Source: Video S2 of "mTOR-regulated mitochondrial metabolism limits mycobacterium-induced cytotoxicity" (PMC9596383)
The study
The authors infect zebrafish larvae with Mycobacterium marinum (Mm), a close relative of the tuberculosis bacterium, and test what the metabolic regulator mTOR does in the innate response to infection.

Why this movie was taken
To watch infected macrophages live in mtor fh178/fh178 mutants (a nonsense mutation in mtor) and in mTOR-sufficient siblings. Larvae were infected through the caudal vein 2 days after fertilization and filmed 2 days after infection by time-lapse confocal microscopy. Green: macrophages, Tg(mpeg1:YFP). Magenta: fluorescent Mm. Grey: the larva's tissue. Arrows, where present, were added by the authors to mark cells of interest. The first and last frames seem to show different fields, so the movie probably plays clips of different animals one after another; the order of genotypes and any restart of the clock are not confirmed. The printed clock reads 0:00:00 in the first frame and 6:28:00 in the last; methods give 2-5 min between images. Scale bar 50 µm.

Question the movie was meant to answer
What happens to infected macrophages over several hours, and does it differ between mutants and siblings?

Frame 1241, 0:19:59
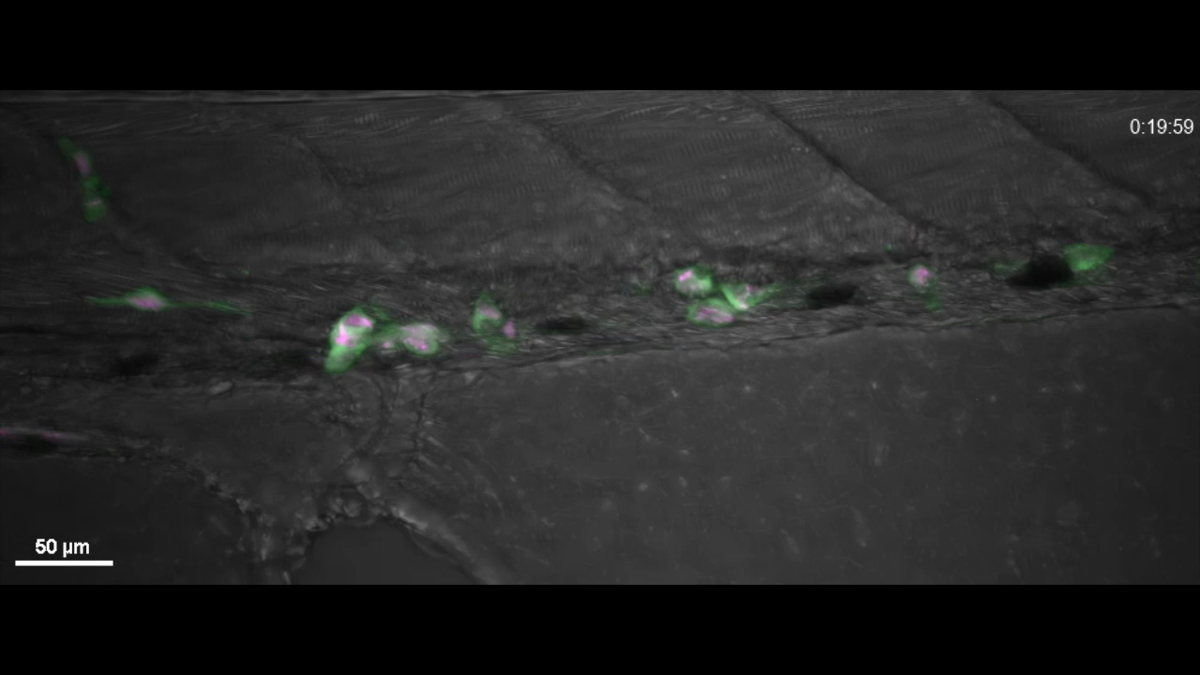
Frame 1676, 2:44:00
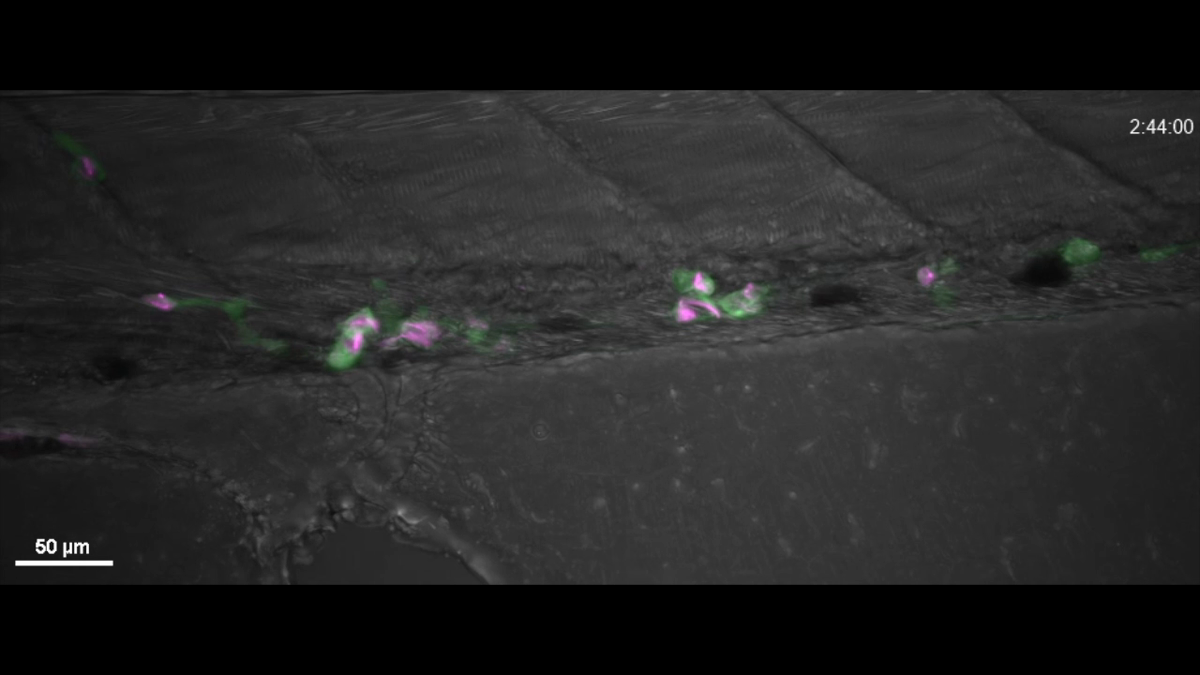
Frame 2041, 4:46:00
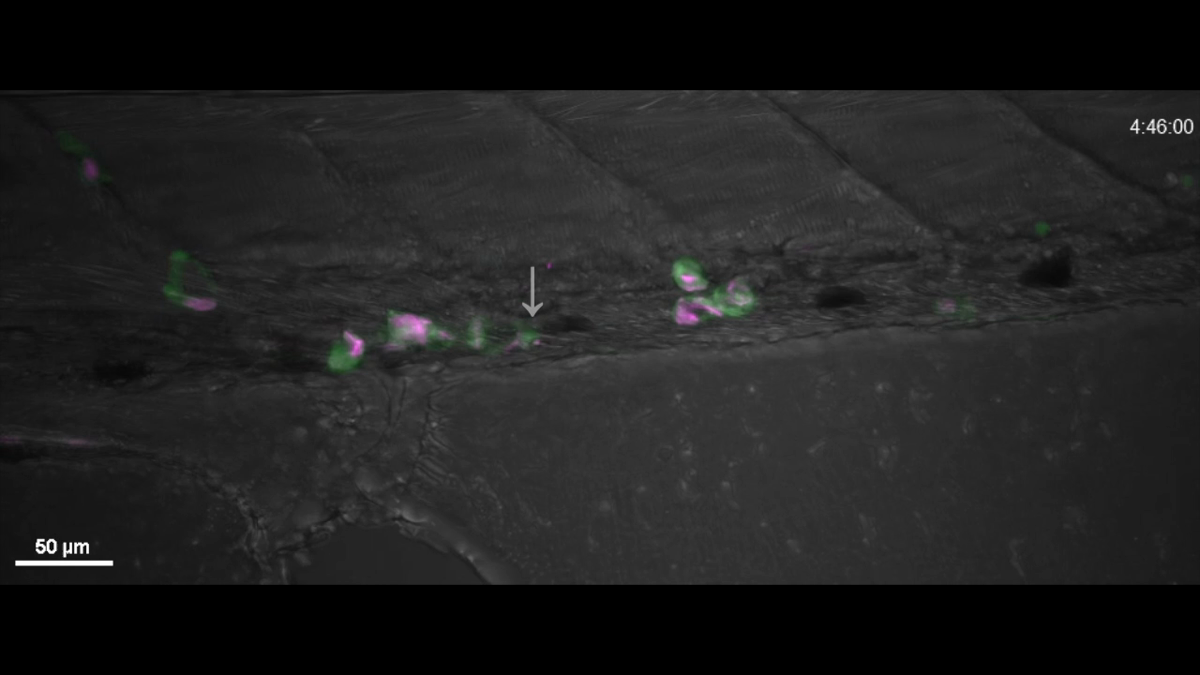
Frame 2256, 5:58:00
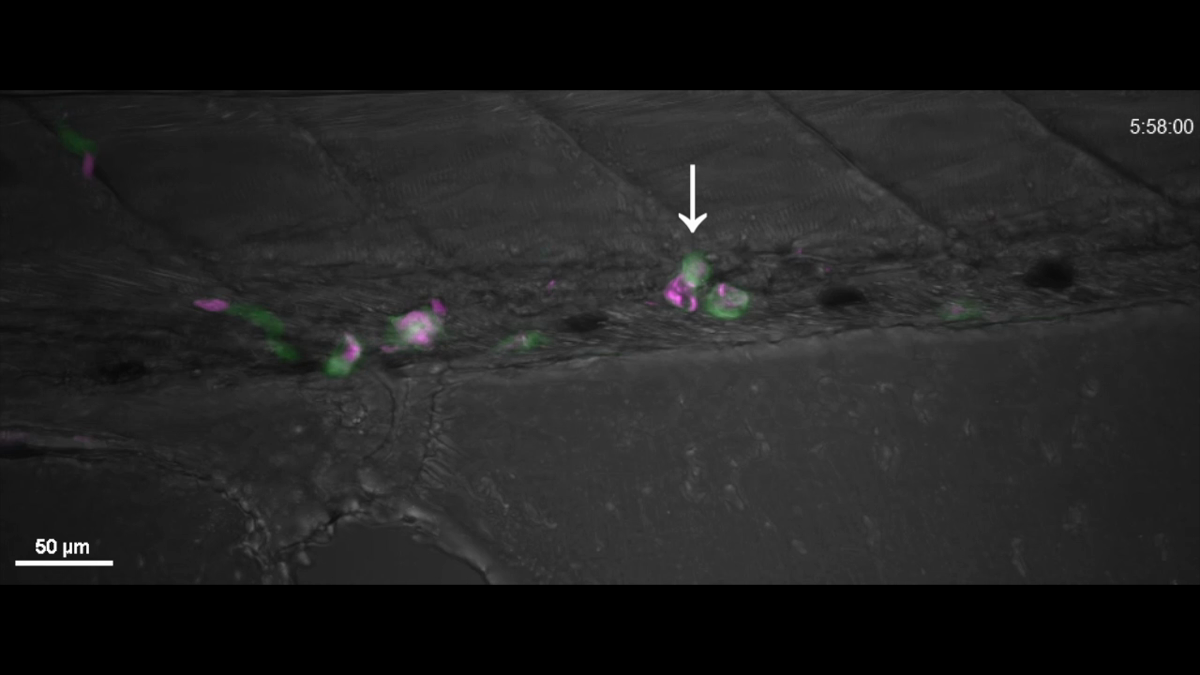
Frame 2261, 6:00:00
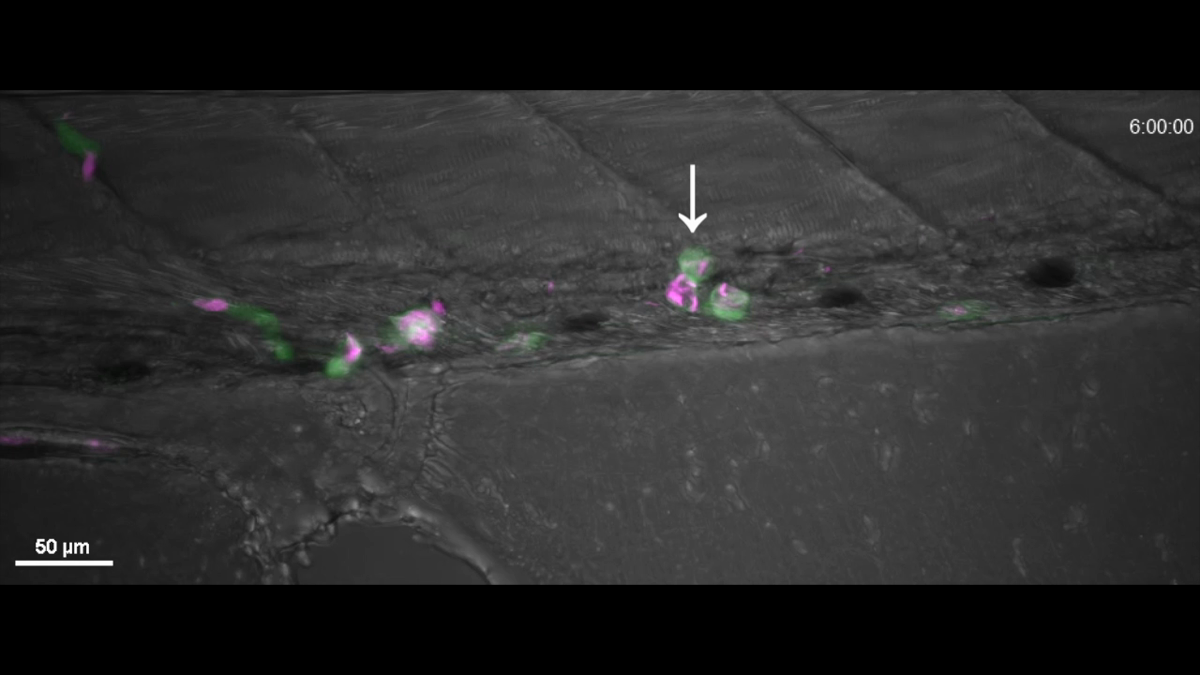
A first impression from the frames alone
A small Mm speck appears to travel tens of micrometres with no visible YFP carrier. Seen: a compact Mm speck with no clear YFP lies just above the infected pair at 1:36, is fainter and slightly closer to the slender infected cell at 1:59, and lies between the two sites at 2:22. By 2:44 it is not separate and a YFP process spans this gap. Known: Mm has no flagella, so directed displacement needs flow or a carrier. Inference: if it is one object, it may be carried by an mpeg1-negative cell such as a neutrophil, by a very dim or dying macrophage, or along a vessel by flow. That would be a route for spreading bacteria after host loss that the YFP label cannot reveal. Identity across the sampled frames is not certain.

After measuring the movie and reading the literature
A roaming bacterial speck without a visible carrier
In one living zebrafish larva, a small clump of tuberculosis-like bacteria appears suddenly, rests twice for about half an hour and hops about 23 micrometres in between with no green macrophage visible around it; what moves it was not tested.

What moves this speck could not be tested: the movie is a projection with no neutrophil or vessel marker. What can be settled is whether one object travels. Mycobacteria do not swim, so a bacterial speck that changes place in a larva must be carried or swept.

Nothing is there at 1:22; at 1:24 a bright speck is present above the infected pair. It is found in 34 of 34 images up to 2:30. It creeps about 10 µm by 1:56 while a nearby macrophage stays fixed, dims, hops about 23 µm between 2:02 and 2:04, and rests until 2:30. At 2:32 it is missing and a dimmer speck sits 55 µm away for one time point; by 2:34 that is gone. The first two stages are one object with good confidence; the last hop is only plausible, because other carrier-free specks cross the clip.

No YFP cell body is visible around it. Averages of 17 and 14 images leave green near zero beyond 12 px, against 19-25 in nearby processes. The right-hand side was left out, and a thin shell on the speck cannot be excluded.

Rest, slow creep and hop fit a crawling leukocyte without visible YFP: a neutrophil, or a macrophage in which infection has silenced mpeg1, a published effect (PMC4596833). Against this, no cell outline is seen, and the last hop would be fast for crawling. Flow in a vessel is nearly as likely. It would explain sudden arrival and loss, and the stretched streak at 1:46; free mycobacteria in zebrafish blood are published (PMC12862661). Transmitted light could not identify a vessel.

The reader's idea of spread after host loss is not supported. The speck arrives before the first arrow in the mutant clip, and no neighbour visibly sheds it, though a death outside the field is possible. One mTOR-sufficient larva with delta-ESX-1 bacteria shows a YFP-free speck at three places in three images, perhaps one object. The 2DG movie gave no repeat, but the detector missed a visible bared clump there, so that is no negative. That clump stayed near its site until about 3:56 and overlaps YFP by 4:16. The slender macrophage gains no Mm signal.

The source paper uses this movie to count dying macrophages (Fig. 2E-G); no passage found mentions travelling specks. The observation is real: one clear case, one possible. Its likely explanations are ordinary.

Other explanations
1. Extracellular Mm in a vessel, alternately stuck and swept by flow: about 35%. For: arrival at full brightness and loss within one interval, a stretched streak crossing at 1:46, published free M. marinum in zebrafish blood, including release by dead macrophages (PMC12862661); the sites lie in or at the edge of the band of high transmitted-light change. Against: that band also covers the haematopoietic tissue, so no vessel is identified; two rests within tens of µm require re-adhesion.
2. Different specks taken for one: about 20% as the full account. Applies mainly to the 55 µm hop; the 23 µm hop also joins two tracks across one interval. Other transient specks in the clip support it. Within each rest, tracking is continuous.
3. Bacteria just released by a local macrophage death: disfavoured, included in rivals 1 and 2 as a possible source. The speck is there at 1:24, before the first arrow (about 2:00), and no neighbour visibly sheds it; an unseen death out of field or depth is not excluded.
4. Artefact (drift, noise, splice): excluded for 1:24-2:30; reference cells stay fixed and the speck is found in 34 of 34 images.

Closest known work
PMC12862661 (passages read), nearest: circulating extracellular M. marinum in zebrafish, with evidence for release by dead macrophages, attaching to brain endothelium. Same: bacteria without a phagocyte can travel in blood. Differs: brain vessels with a vessel reporter; it holds that elsewhere in the body spread is within phagocytes.
PMC4596833 (passages read): mpeg1 transgene fades in living M. marinum-infected macrophages. Differs: granulomas at later times, no moving specks followed.
PMC4142731 (passages read): single bacteria inside and outside phagocytes near brain clusters after bloodstream infection. Differs: no movement steps in the tail.
PMC4509513 (abstract only): necrosing granuloma macrophages release Mm; no transport.
Left as new: only the timed stop-and-go path of one speck in the tail region.

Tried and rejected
Hidden YFP rim: none found beyond 12 px on the side measured; closer in not resolvable. Uptake by the slender macrophage: magenta minus green suggested a gain (111-178 before, 192-249 after), but YFP overlap changes that measure; the background-subtracted red measure shows none. Vessel map from transmitted-light change: cannot separate vessel from haematopoietic tissue. Mutant-specificity: not supported, given the possible case in an mtor+ larva. Rates per larva: not given, because short tracks in dense mmc7 clips include static bacteria dipping across threshold, and the detector missed a visible clump in mmc5.

